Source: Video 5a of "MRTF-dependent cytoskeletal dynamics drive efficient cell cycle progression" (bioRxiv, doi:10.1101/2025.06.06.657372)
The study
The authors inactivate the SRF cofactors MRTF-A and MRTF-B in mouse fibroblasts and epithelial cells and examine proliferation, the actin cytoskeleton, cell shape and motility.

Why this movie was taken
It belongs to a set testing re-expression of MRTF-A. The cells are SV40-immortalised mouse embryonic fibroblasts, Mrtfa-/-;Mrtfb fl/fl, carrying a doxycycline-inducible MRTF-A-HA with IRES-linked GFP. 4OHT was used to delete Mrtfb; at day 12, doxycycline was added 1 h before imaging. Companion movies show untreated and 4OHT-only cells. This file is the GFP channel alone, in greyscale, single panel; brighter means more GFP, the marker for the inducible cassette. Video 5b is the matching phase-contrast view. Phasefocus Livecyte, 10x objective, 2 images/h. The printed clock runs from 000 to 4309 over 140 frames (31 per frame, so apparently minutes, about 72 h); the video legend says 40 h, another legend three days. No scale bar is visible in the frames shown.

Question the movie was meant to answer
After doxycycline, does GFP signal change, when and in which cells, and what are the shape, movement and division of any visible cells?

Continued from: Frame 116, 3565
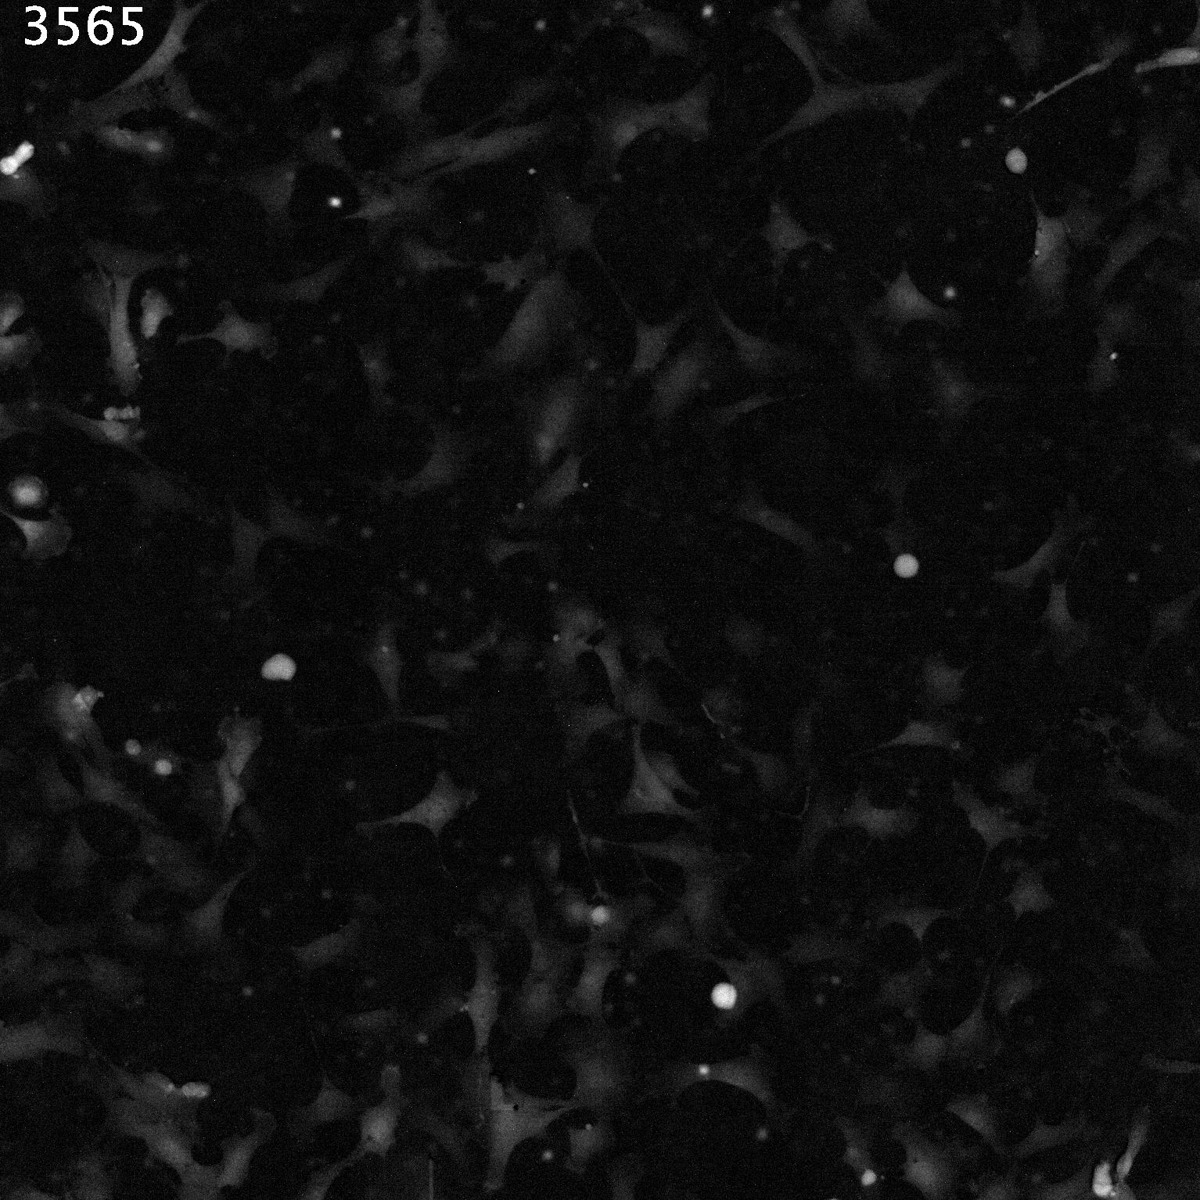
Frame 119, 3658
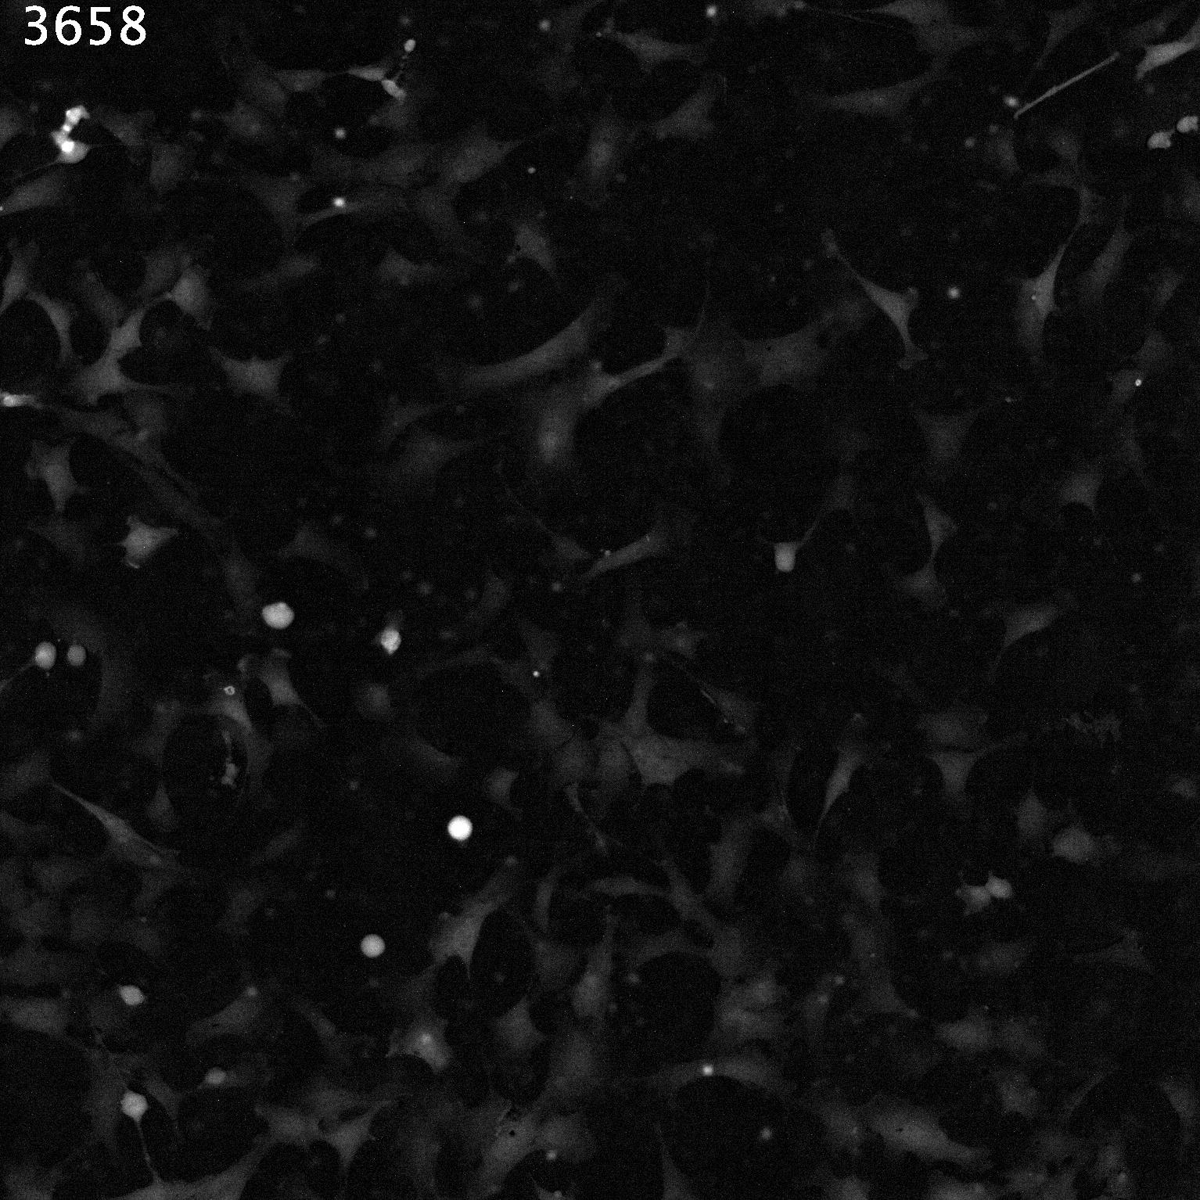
The GFP-positive fibroblasts are still dividing in quick succession, and the switch into mitosis is especially clear. A tapered cell in the lower middle keeps its long tail through clock 3627, yet is a very bright sphere on nearly the same site by 3658; a spindle-shaped neighbour below it rounds in the same step. Such speed suggests mitotic kinases dismantling adhesions while cortical actomyosin contracts, acting on existing proteins rather than awaiting MRTF-driven transcription.

Exit is similarly brisk. A cell round at 3596 in the upper middle is ragged by 3627 and elongated by 3658; another at right centre gives two spread daughters. Near the arrested cell, though, one ragged body stays compact while its probable sister is no longer distinct, suggesting uneven re-spreading. The raised sister at the left edge has apparently spread.

The left-side round cell remains unsplit after about 310 clock units, so prolonged arrest or loss of adhesion looks likelier than ordinary mitosis. Spread cells remain dim.

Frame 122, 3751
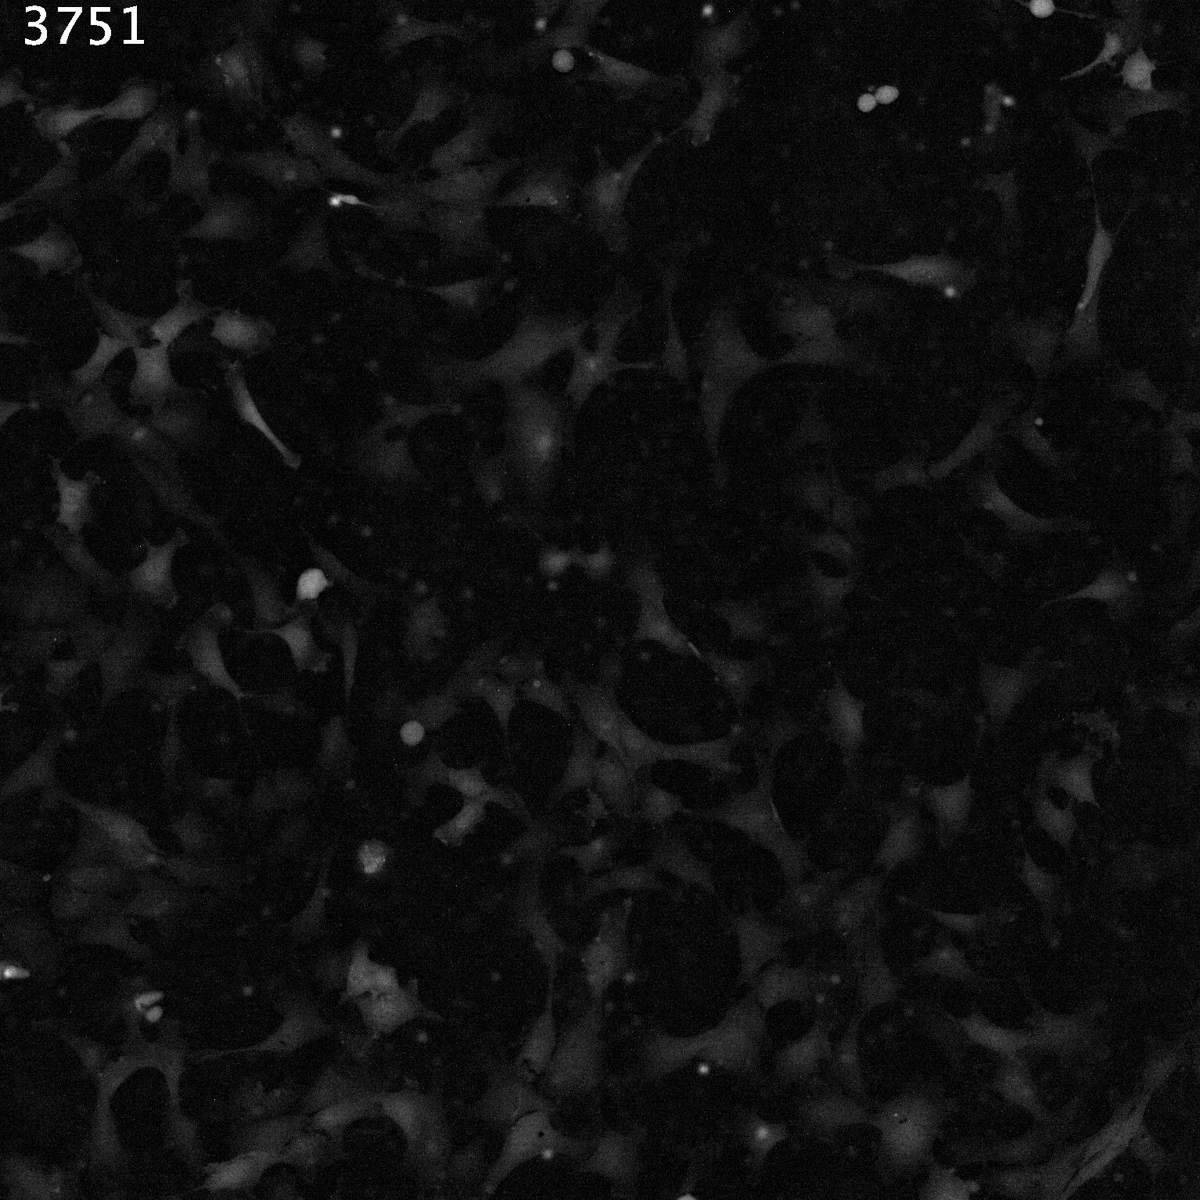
The GFP-positive fibroblasts are still moving rapidly through mitosis, with most daughters re-adhering promptly. The very bright sphere in the lower middle becomes a lobed row by clock 3689 and two flattened, adjoining bodies by 3720. Just below, another compact cell appears at 3689, probably the neighbouring tapered cell drawn in; it forms blebbing clusters by 3720, replaced by broad sheets at 3751. Near the centre, a round cell becomes a beaded chain, then two dim lobes, completing the same sequence.

The spindle-shaped cell that rounded at 3658 behaves differently: it is irregular by 3689, vigorously blebs by 3720, and is a single compact, granular body at 3751. This could be a failed division or early apoptosis, so blebbing does not always lead to prompt re-spreading.

The left-side round cell still has not split after about 400 clock units, its outline now uneven, making ordinary mitosis less likely still. Spread cells remain dim.

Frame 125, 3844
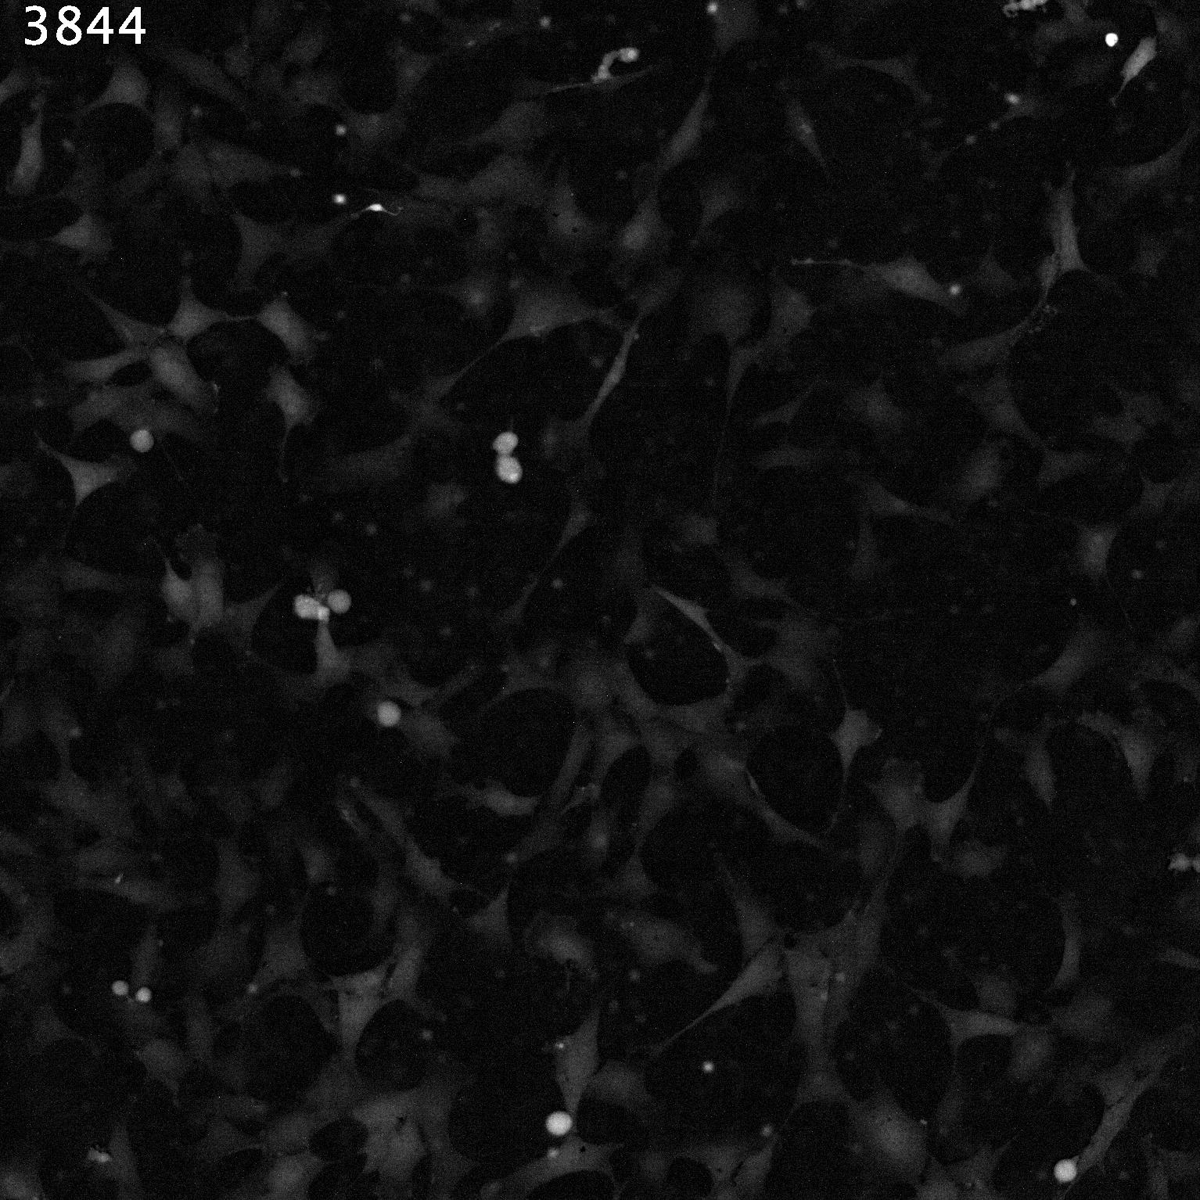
The GFP-positive fibroblasts still round up and divide quickly, though some cells are slow to leave the rounded state. Near the centre, a cell still spread at clock 3782 is a bright ball on a thread by 3813 and two equal lobes by 3844, lined up with that thread. This again fits retraction fibres guiding the spindle. Three more cells, one at left and two at the bottom, are newly round.

The long-arrested left-side cell becomes irregular at 3813 and clustered lobes by 3844, beside a smoother round body. It may be dividing late or abnormally, or fragmenting in apoptosis; the smooth body could be a neighbour. The round cell below it looks two-lobed at 3782, but a single round body occupies the site afterwards, so one daughter may have spread or the furrow regressed.

At lower left, two small round bodies separate and reorient without spreading over about 90 clock units, suggesting poor re-adhesion or death. The granular body is no longer evident by 3782, its fate unresolved. Spread cells remain dim.

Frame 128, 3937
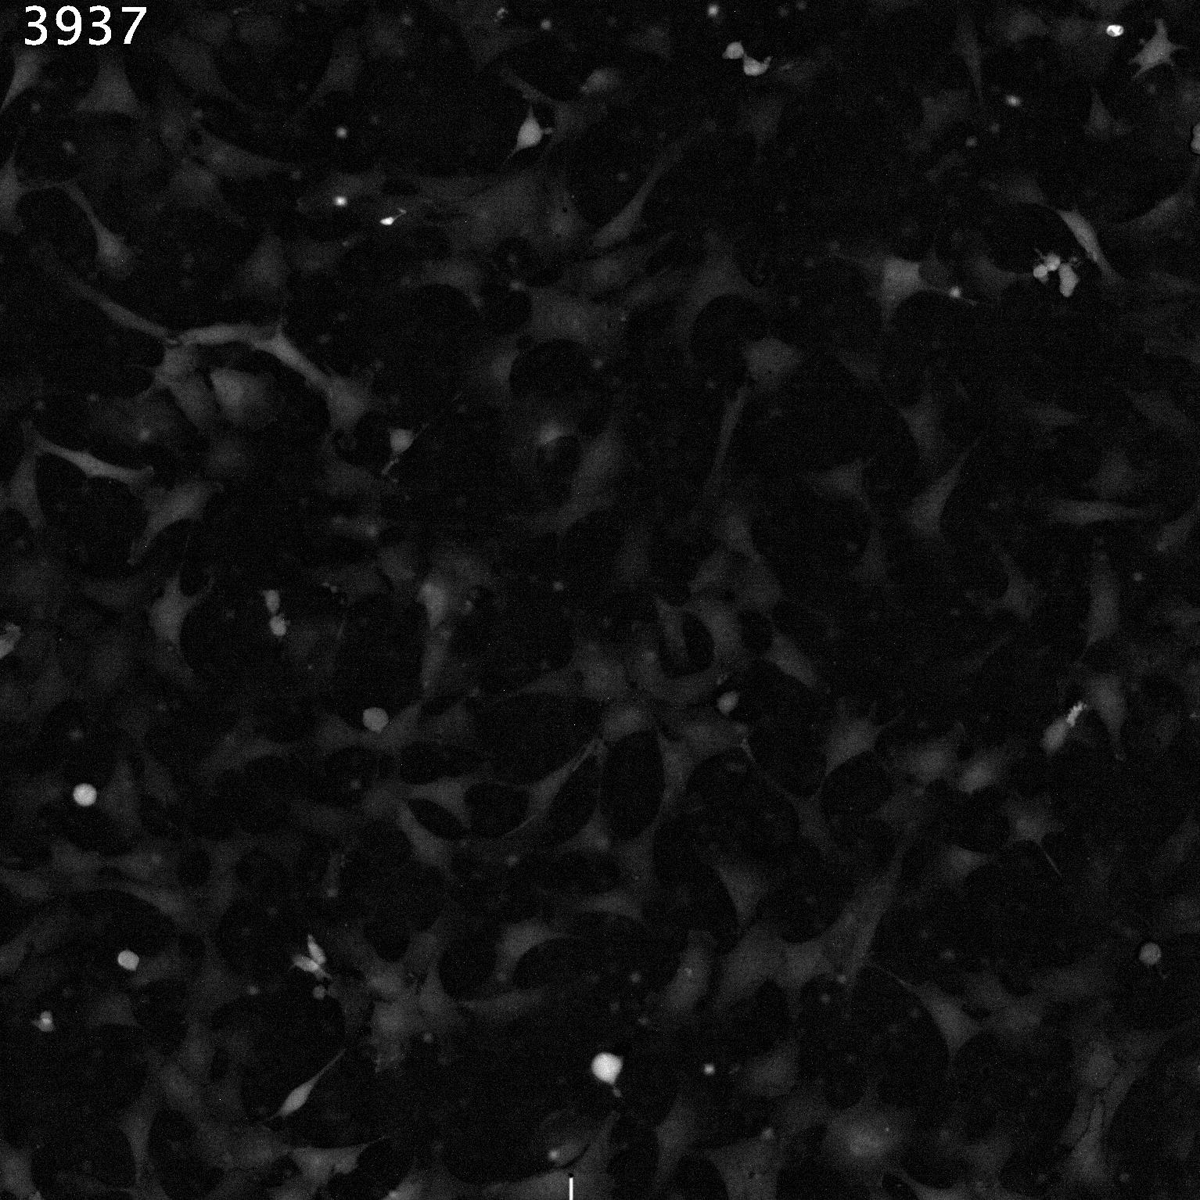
The GFP-positive fibroblasts keep cycling quickly, and most daughters re-spread promptly. The two equal lobes near the centre begin flattening unevenly by clock 3875, one still compact while the other is broader, yet both are spread by 3906. Sister cells can evidently re-adhere at slightly different rates without either failing. On the left side, a cell that was probably spread at 3875 is a sphere on a thread by 3906 and two-lobed by 3937. At upper right, two round bodies at 3906 become blebbing clusters.

The long-arrested cell's lobes shrink to a small irregular pair at 3875, and only spread cells are evident there by 3906. Late division with re-adhesion is now more plausible than I allowed, though fragmentation or detachment remains possible.

The round cell below stays unsplit throughout. Of the two unspread bodies at lower left, only one is clear by 3937, consistent with poor adhesion or death. Spread cells remain dim.

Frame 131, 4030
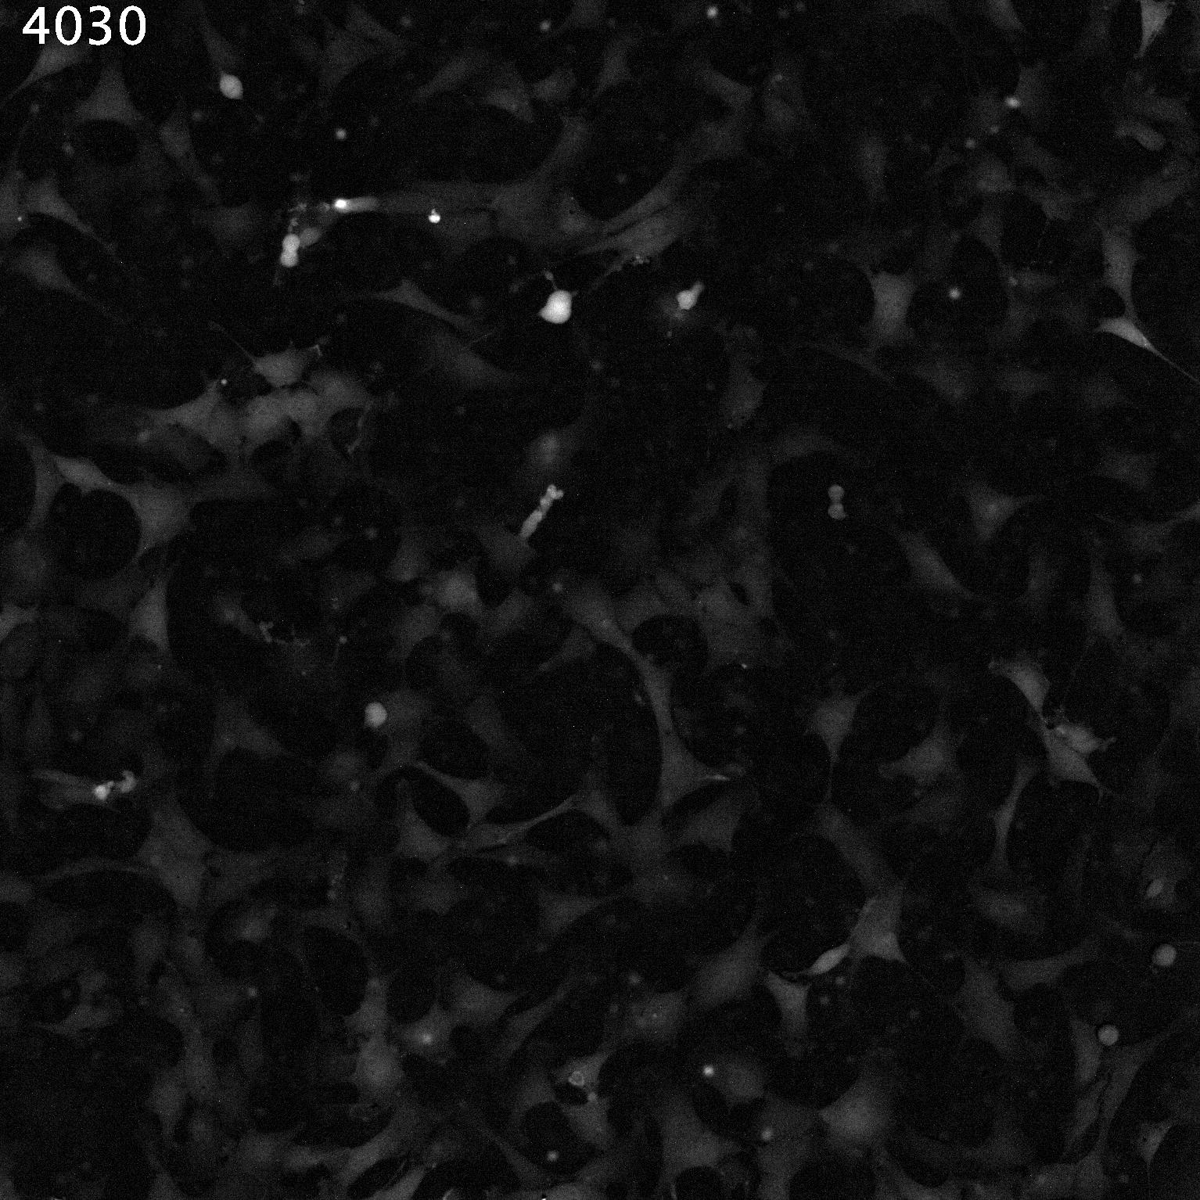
The GFP-positive fibroblasts continue to pass briskly through division. Near the centre, an elongated cell at clock 3968 becomes a tapered sphere by 3999 and a lobed row by 4030, along the line of the thread it left at rounding. This again suggests that old adhesions guide the division axis. In the upper middle, a tapered cell draws in at 3999 and is a very bright ball at 4030, while the sphere at bottom centre turns ragged by 3968, then flattens. The upper-right blebbing clusters are replaced by spread cells, supporting mitotic exit.

Sisters do not always re-spread together: a cell round at 3968 forms a beaded chain by 3999, then leaves a compact body beside a dim, flattened patch, probably its sister.

The left-side round cell still has not split, so delayed mitosis or poor adhesion remains likely; a right-side one also stays round throughout. At lower left, compact bodies give way to dim spread signal by 4030, so late re-adhesion is as possible as the death I suggested.

